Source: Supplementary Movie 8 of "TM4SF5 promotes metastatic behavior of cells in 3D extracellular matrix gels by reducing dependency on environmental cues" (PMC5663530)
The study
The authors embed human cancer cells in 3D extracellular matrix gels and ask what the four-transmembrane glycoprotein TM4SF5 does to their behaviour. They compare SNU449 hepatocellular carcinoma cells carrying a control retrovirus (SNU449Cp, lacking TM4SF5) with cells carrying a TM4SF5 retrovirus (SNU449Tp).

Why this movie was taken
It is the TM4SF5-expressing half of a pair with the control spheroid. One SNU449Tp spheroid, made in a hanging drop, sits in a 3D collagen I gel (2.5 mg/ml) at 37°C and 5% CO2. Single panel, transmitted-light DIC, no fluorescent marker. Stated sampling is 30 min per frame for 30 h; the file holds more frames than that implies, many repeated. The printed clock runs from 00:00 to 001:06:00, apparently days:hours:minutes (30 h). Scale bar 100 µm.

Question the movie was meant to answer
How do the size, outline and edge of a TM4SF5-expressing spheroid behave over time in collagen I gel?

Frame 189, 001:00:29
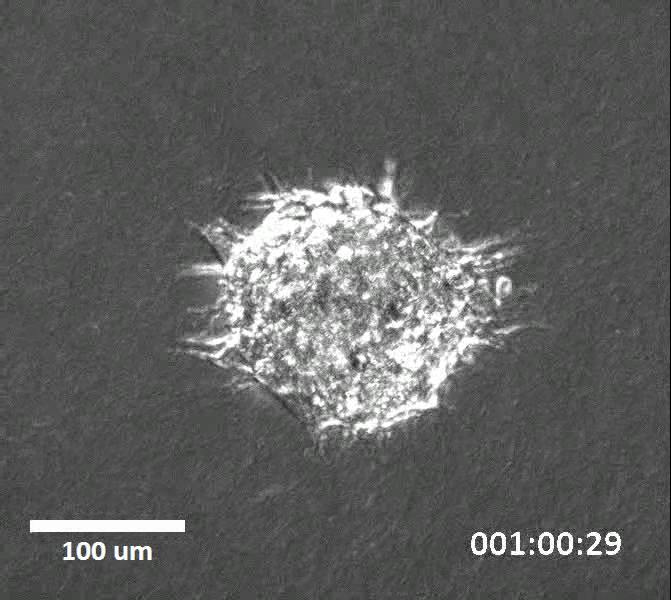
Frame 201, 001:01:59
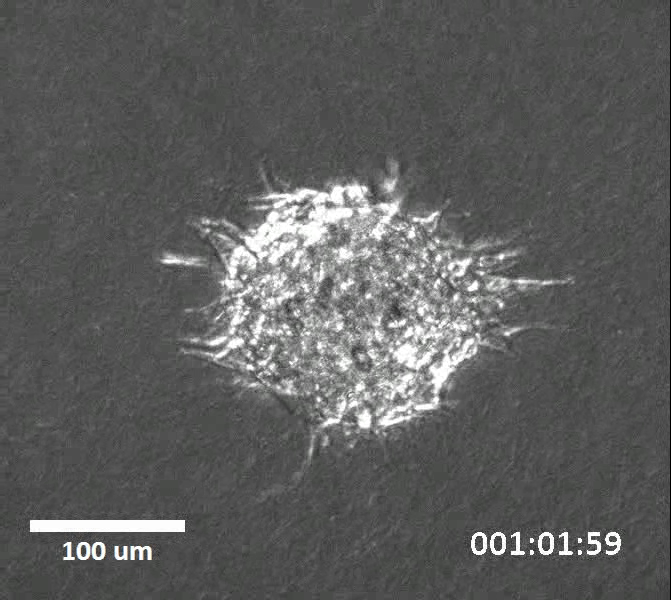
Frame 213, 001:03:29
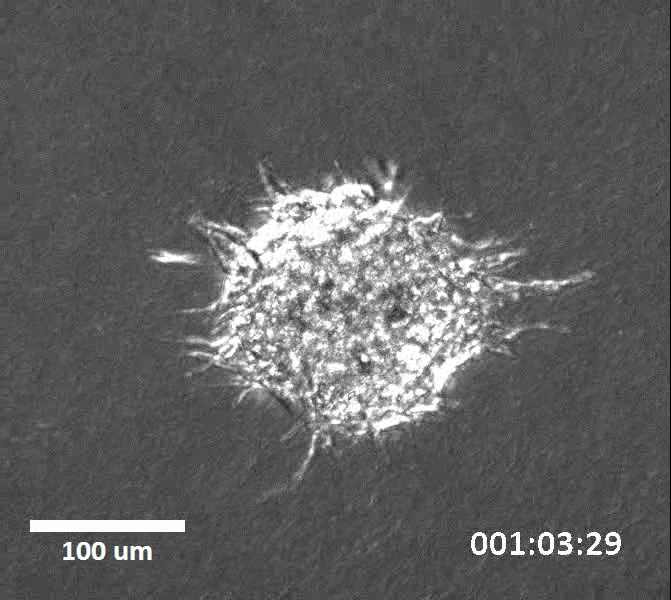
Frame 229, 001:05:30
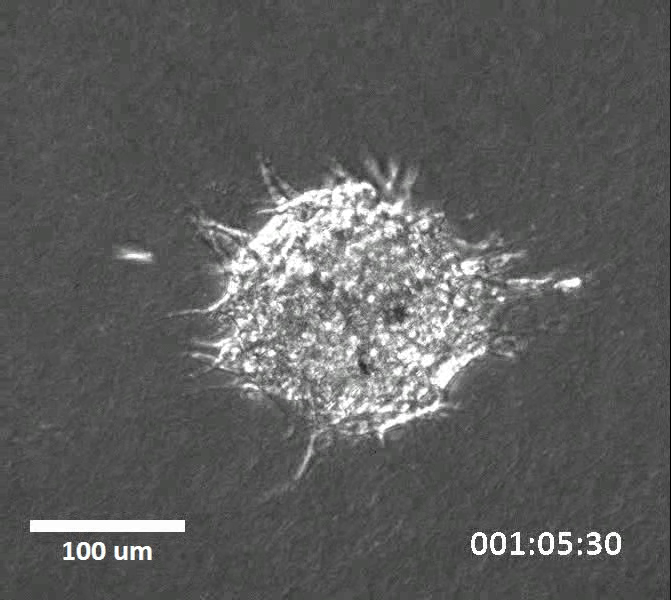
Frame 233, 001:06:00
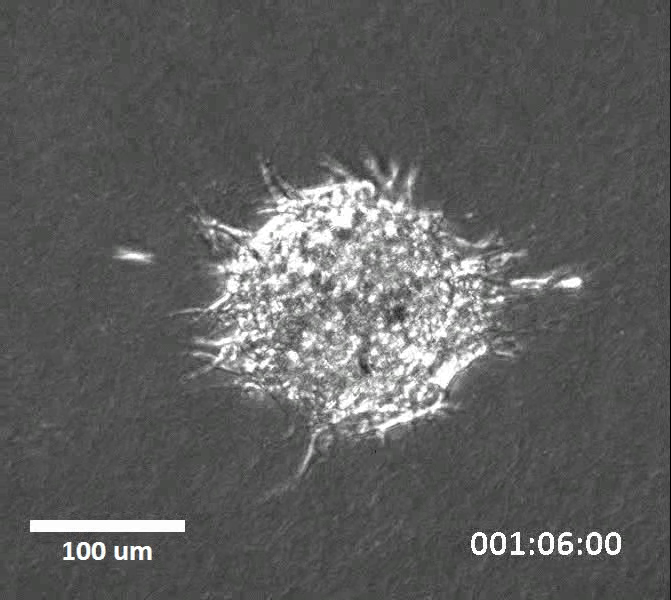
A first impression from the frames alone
A slender spindle leaves the rim as a straight pair of lines and moves outward in one step, possibly as a motile cell fragment. Seen: a straight pair of lines emerges from the rim around 23:59-001:00:29. Its base fades, and a compact spindle about 25 µm long and very thin ends nearly 50 µm from the rim. Most of its travel falls between about 001:04:00 and 001:05:00, as stretching followed by rear shortening, with slow creep before and a pause after. The gel does not move outward with it. Inference: it could be a whole cell squeezed into a track, with the pair being the two edges of one cell. It could also be an anucleate fragment that keeps crawling. It looks thin for a hepatocellular carcinoma cell from this spheroid, and no nuclear bulge is seen. Self-moving fragments are known in other cell types. If TM4SF5-expressing cells shed them, counts of 'disseminated cells' in DIC would be inflated.

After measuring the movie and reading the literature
A slender body crawls out of a spheroid
One slender body comes out of a ball of tumour cells, stretches, pulls in its rear and stops about 30 µm clear of it; it is most simply a cell crawling away, but nothing in the recording shows whether it has a nucleus.

The test that would decide this, a nuclear label with depth stacks, cannot be run on these data. What follows concerns one body in one spheroid.

Late in the recording a TM4SF5-expressing liver carcinoma spheroid releases a slender body from its left rim. The event is real and present in 12 independent images. A blunt stub at 24 h lengthens into paired bright lines, loses contact with the rim, and lies well outside by 29 h. The file repeats each image about four times, so jumps between frames reflect the 30-min sampling.

The movement looks like one crawling cycle. Between 28.0 and 28.5 h the front advanced 13.5 µm and the rear 7 µm; in the next half hour the front gained 6 µm and the rear 15.5 µm; then it paused. Gel texture nearby moved at most one pixel, inward, so the matrix did not carry it. The gap holds no line of ordinary protrusion contrast, though a faint or out-of-focus tether would be missed.

Is it a fragment? Thinness is weak evidence. At half maximum the body is 4.5 µm wide, about twice a thin protrusion in the same images. The only other body separating in this movie has a similar outlined area, 128 against 138 µm². But several measurements lean the other way. The spindle is thinner than that neighbour, 4.5 against 5.2-5.8 µm, and about 10 against 13-16 µm at the outer edge. Treated as rounded, its volume is about 700 µm³, a quarter to two fifths of an assumed 15-18 µm cell. Its brightness and area fell over the last hours. The neighbour itself is not proven to have a nucleus. Nuclei could not be picked out by eye in other cells of the spheroid, so their absence here says little.

No link to TM4SF5 can be drawn. There is one spheroid per condition, and the control grows a similar spindle in its last hour, still attached at the end. Detachment of a spindle was seen in 0 of 3 other movies, two of which contain no spheroid.

The source paper reports dissemination and outward protrusions, citing this movie, without following this body; Fig 5B is too small to judge nuclei. Cells crawling out of spheroids in collagen are known (PMC4673294; PMC6995242), and the nucleus is cited as needed for 3D migration (PMC7500557).

Ordinary escape of a whole cell is the best reading, about 78% likely; a motile fragment remains possible at about one in ten.

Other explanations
1. Motile anucleate fragment, about 11%. For: low estimated volume, falling area, no visible nucleus. Against: the other separating body is equally small by the same rule, and earlier work is cited as finding the nucleus needed for 3D migration. Not excluded. 2. Part of a cell still tethered above or below focus, about 8%. For: starts defocused; a line fainter than about 10 levels would be missed. Against: the rear moved about 25 µm outward after 28 h and the gap shows no line in 3 of 3 late time points. 3. Visible collagen bundle, about 1%: it would not retract its rear while nearby gel stays still. 4. Passive transport by gel or stage, under 1%: gel moved 0-1 px, inward. 5. Compression or repeated-frame artefact, under 1%: present in 12 of 12 independent images, although faint detail around it is erased by compression blocks.

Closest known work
Nearest opened: PMC4673294 (passages), time-lapse of colon cancer cells leaving spheroids in 3D collagen I by crawling; same kind of event, different cells and driver. What is left as new is only this one unlabelled example in TM4SF5 liver cells. PMC5663530 (source, passages and Fig 5 opened): same cells, claims dissemination, does not follow a separated body. PMC6995242 (passages opened): Lewis lung carcinoma cells with labelled nuclei spread individually in collagen from coated beads; has the nuclear label missing here. PMC7500557 (passages opened): cites earlier work that the nucleus is dispensable for 1D and 2D but required for 3D migration. Not opened, search results only: PMC13419584, motile neutrophil cytoplasts in lung capillaries (preprint); PMC4484459, large oncosomes of 1-10 µm. Five searches on fragments, enucleated cells and TM4SF5 found no crawling fragments from TM4SF5 cells.

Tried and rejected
Automatic sizing of single cells in s006 and s007: halos inflate round cells to 22-24 µm and too few isolated spindles were segmented, so there is no proven whole-cell spindle as a size control. Long-interval gel matching: correlation falls to 0.6-0.7 and the 2-px inward shift is partly whole-field drift. Random placements for the tether test often hit the spheroid, so the added-line test was used. Control round body: height and width vary from 12 to 18 µm and its 132-155 µm² comes from a different threshold, so it is only a rough comparison. A new stub at the rim near the same spot as a follower cell: brightness fluctuates and it lies about 10 px off the spindle axis; no claim made.

